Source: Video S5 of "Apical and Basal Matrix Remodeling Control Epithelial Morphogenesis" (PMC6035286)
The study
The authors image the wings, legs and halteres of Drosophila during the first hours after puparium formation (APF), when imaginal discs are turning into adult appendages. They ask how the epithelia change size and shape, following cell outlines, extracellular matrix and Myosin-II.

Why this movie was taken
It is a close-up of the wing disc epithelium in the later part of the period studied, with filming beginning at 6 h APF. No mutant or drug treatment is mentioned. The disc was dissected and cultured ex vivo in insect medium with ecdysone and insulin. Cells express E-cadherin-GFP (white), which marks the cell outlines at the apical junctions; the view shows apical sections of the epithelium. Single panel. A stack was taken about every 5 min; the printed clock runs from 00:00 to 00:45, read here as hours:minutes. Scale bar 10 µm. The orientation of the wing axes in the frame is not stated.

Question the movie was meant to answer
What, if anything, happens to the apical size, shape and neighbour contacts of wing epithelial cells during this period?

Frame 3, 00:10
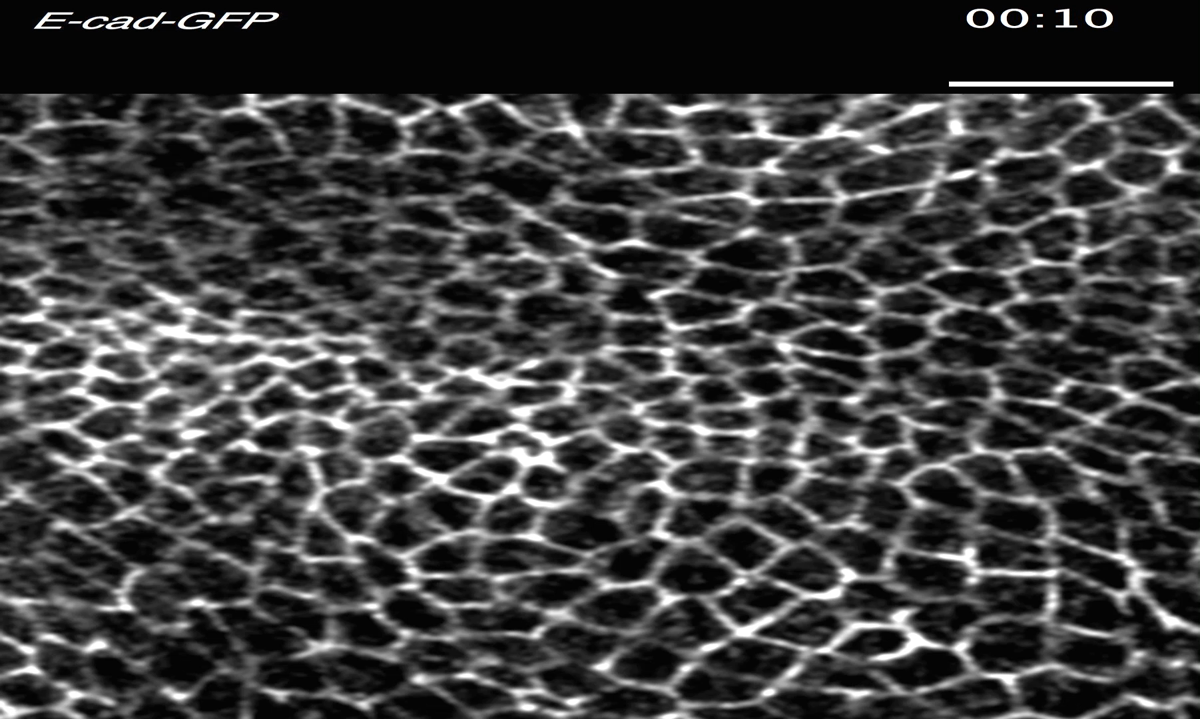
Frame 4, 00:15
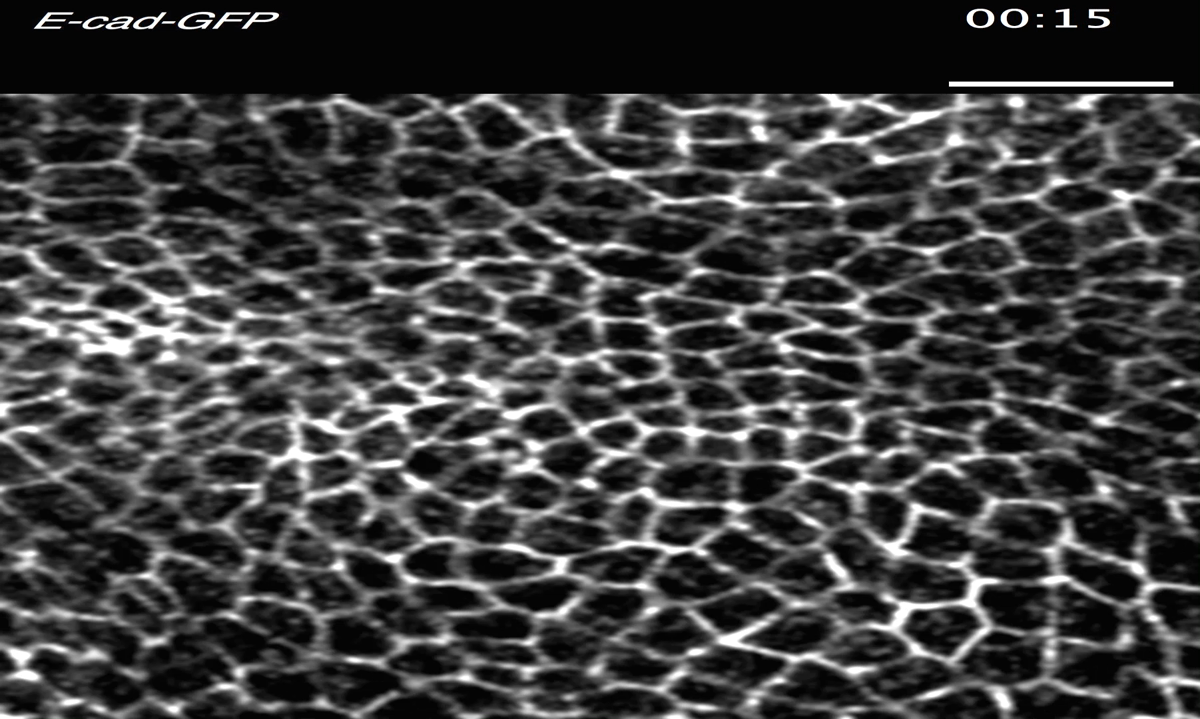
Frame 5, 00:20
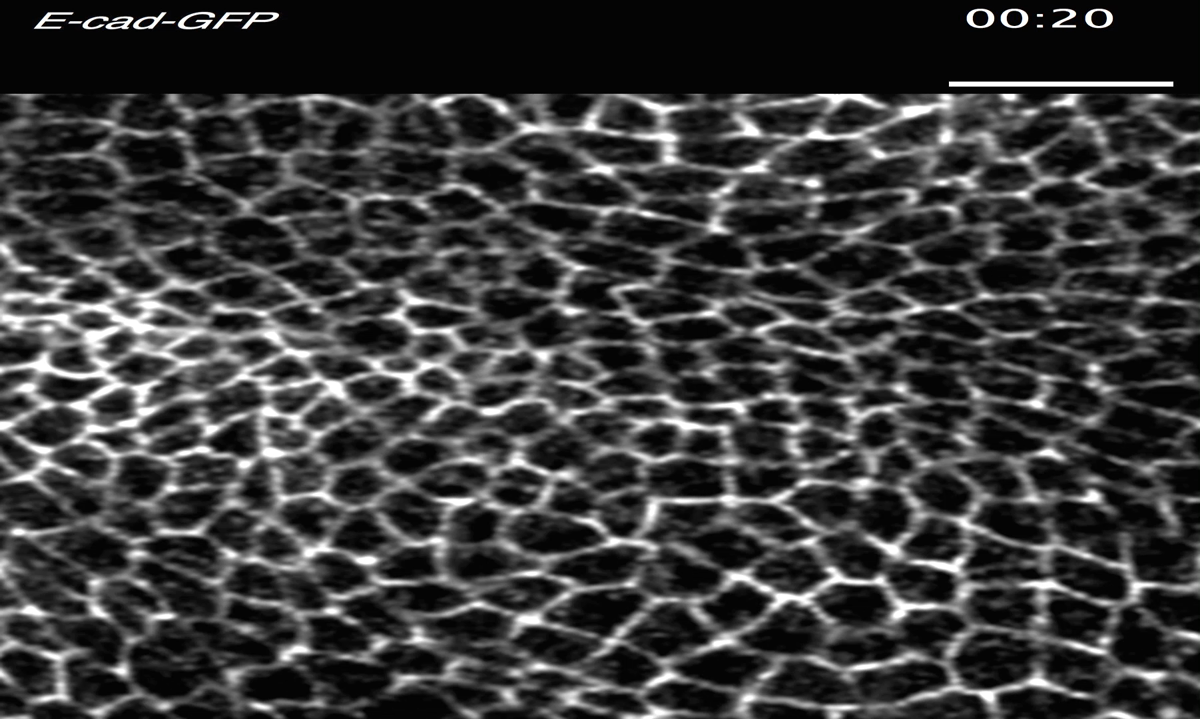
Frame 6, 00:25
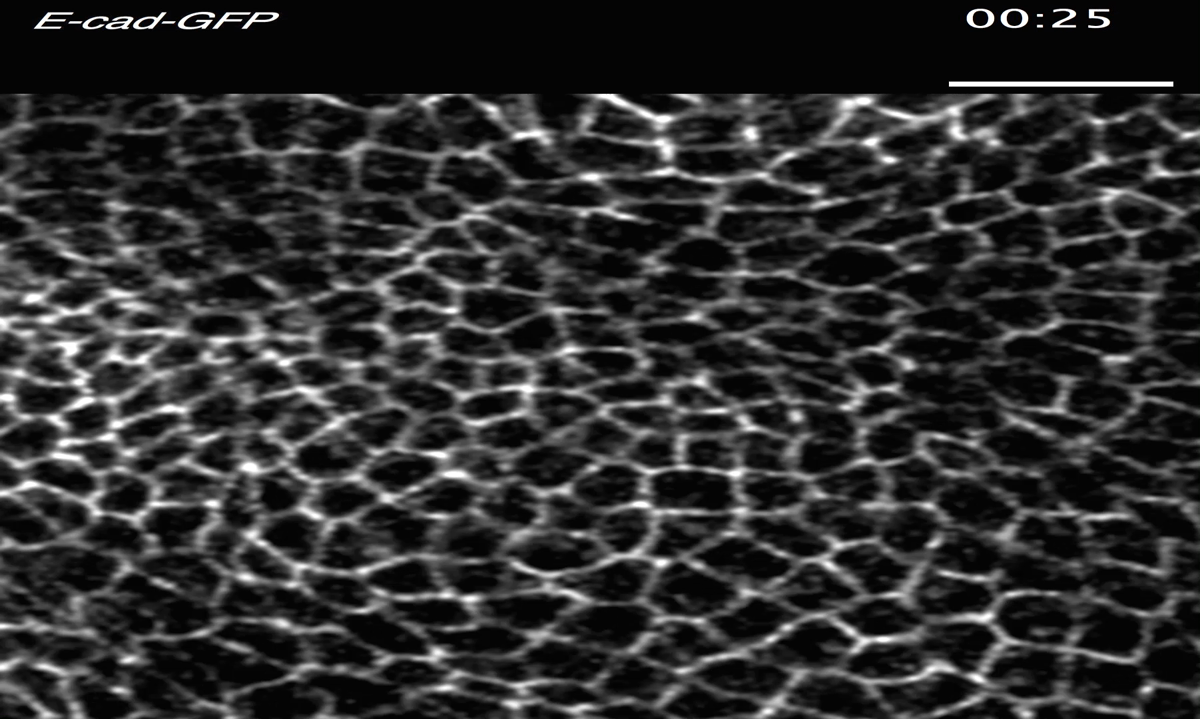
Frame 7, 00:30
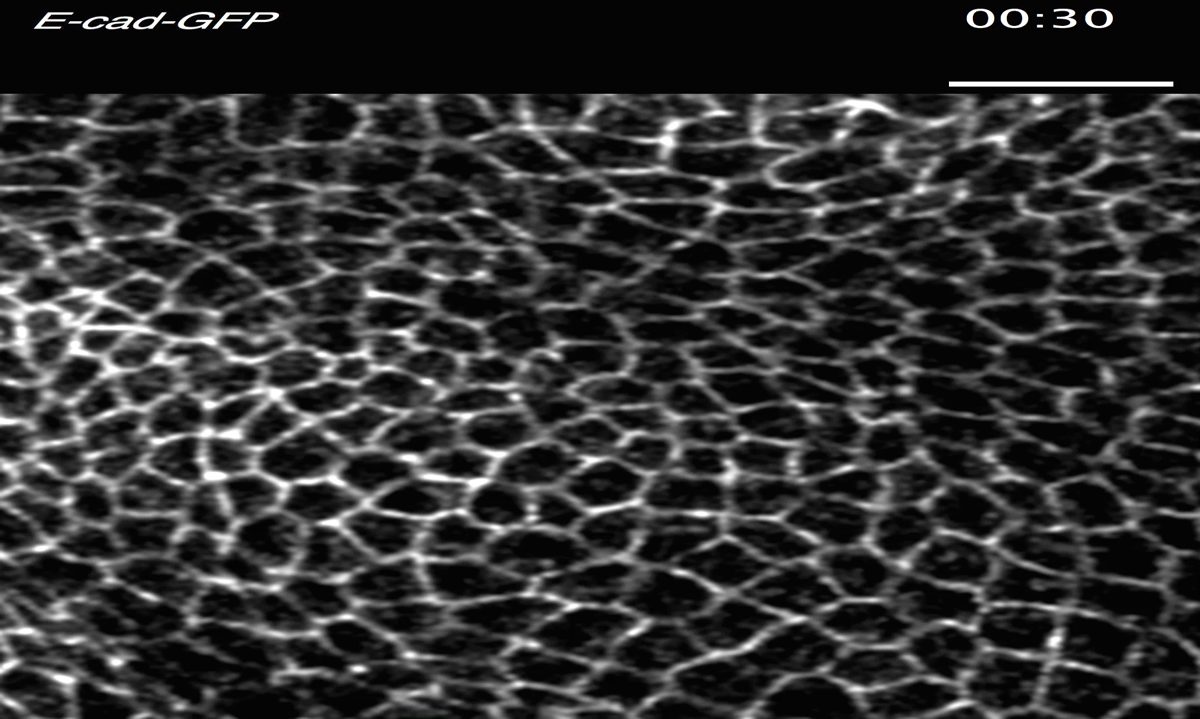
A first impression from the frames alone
Rapid, nearly isotropic apical enlargement with conserved neighbours. Frames: tracking in the notes gives about 30% more apical area in 45 minutes, with about 13% stretch along the band and 12% across it. No starting contact is convincingly lost among followed cells, and fewer, larger polygons fill the field at the end. Knowledge: tissues that elongate often do so by oriented stretching or T1 exchange, and neither is evident here. Inference: tall cells probably shorten and spread as matrix or tension restraint is lifted. The tissue may therefore gain area first, with elongation set elsewhere or at another time. Height is not visible, and flattening of a curved sheet may add to the gain.

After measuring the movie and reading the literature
Wing cells widen and mostly keep their neighbours
In one fly wing filmed from 6 hours after pupation begins, 133 of 153 followed cell tops grew, with a typical gain of about 30% in 45 minutes and similar stretch along both image axes, while 364 of 379 contacts were kept, as the source paper already reports.

The limits first. This movie cannot show why the cells widen: it has no cell height, no matrix or Myosin marker and no perturbation. It is one disc, and I followed 153 of 359 segments.

Within that, the first reader was right about the pixels. From about 6 to 6.75 hours after puparium formation, 133 of 153 followed cells enlarged, with a median gain of 32.5%, and 20 did not. Tissue deformation, measured separately, gave 31%, with 15% stretch vertically and 14% horizontally. Cell shapes put slightly more stretch on the horizontal axis, so 'nearly isotropic' is as far as I would go.

Growth is neither immediate nor sheet-wide. Area is flat for 10-15 minutes. Central rows gain about 67%, while only 16 of 24 cells in the top rows and 12 of 19 in the bottom rows grew.

Of 379 contacts, 364 were kept. I viewed all 17 larger apparent changes and found no clean exchange; many came from a tracking slip on the left side, and one vertex is ambiguous. Two cautions: the automatic loss fraction is no lower than in the earlier, rearranging stage, where only gained contacts are more frequent, and the sample would have held only about four exchanges at the earlier-stage rate. Rare exchanges remain possible.

The whole-wing movie shows a similar lag and then a silhouette 45% larger by 80 minutes. The earlier-stage cell movie instead shows shrinkage and narrowing on one axis.

The likely cause is flattening of columnar cells after matrix removal. That rests on the authors' other samples: falling cell height, protease inhibition and Myosin-II relocation. Unfolding of a sloped sheet may add to the gain; the centre stretches about 1.2-fold both ways, which argues against it as the main cause. The suggestion that area is gained before elongation is not supported: the paper places elongation earlier, at 4-5 hours.

The source paper made the movie for this point. Its text cites Video S5 for isometric apical growth, Figure 3E-G plots it, and Figure S2C even shows the lag. The finding is already reported.

What is left is small: cells that start small gain proportionally more, about half of which is explained by position. I did not find this in the paper passages or searches. With one disc and no depth information it is a lead only.

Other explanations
1. Unfolding of a sloped or curved sheet (about 10% as main cause; a minor part is plausible). For: blurred bright compressed band at left in frame 1, and the largest gains lie in the central band. Against: unfolding should stretch mainly across the band, but its central blocks stretch about 1.2 both ways; the silhouette and the authors' cell areas also grow. Not testable without the z stack.
2. Zoom, focus or bleaching artefact (about 2%). For: signal drops near frames 5-6, when growth becomes visible. Against: scale bar identical in 10 of 10 frames; growth is spatially uneven; two measures agree.
3. Segmentation merging (about 2%). Raw counts fall 343 to 263, but same-cell tracking and flow agree.
4. Hidden neighbour exchange at a low rate: open. Five-minute sampling, one ambiguous vertex, filtered cells and modest power. With the same pipeline the earlier-stage movie gave 55 gained contacts of 689; of six viewed, at least two (234/294, 174/210) look rosette-like to me.

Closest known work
PMC6035286 (source; passages, figures and supplement opened): same tissue, stage, movie and conclusion, in more wings. Left over: only the dependence of gain on starting size and place, weakly supported.
PMC11637009 (passages opened): wing disc eversion to 6 h APF; a radial cell-area gradient disappears by 4 h APF. This is related size evening, but earlier and during folding.
PMC7063672 (passages opened): Ubx represses Stubble and Notopleural; matrix removal permits wing flattening. Same mechanism, no cell kinetics.
PMC10897427 (passages opened): later 3D wing stages; differs in stage and structure.
PMC13728232 and PMC4574473: abstract openings only, not opened; early basal-matrix curvature change and later pupal wing shaping.

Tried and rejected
Raw watershed (343 to 263 segments, median +44%) overstates growth as contrast falls. A full warp of frame 10 onto frame 1 was too distorted to judge contacts. Automatic contact changes were not accepted as exchanges after viewing all 17 large ones; nor can they be used alone to prove conservation, since the automatic loss fraction is no lower than in the earlier stage. Ending tracking at frame 8 to avoid the slip still gives 126 of 153 larger, x1.258, 368 of 379 contacts kept, but four large losses and four large gains, partly different pairs, of which I viewed only 241/254 and 285/318. mmc8 does not test expansion: its control silhouette first shrinks.

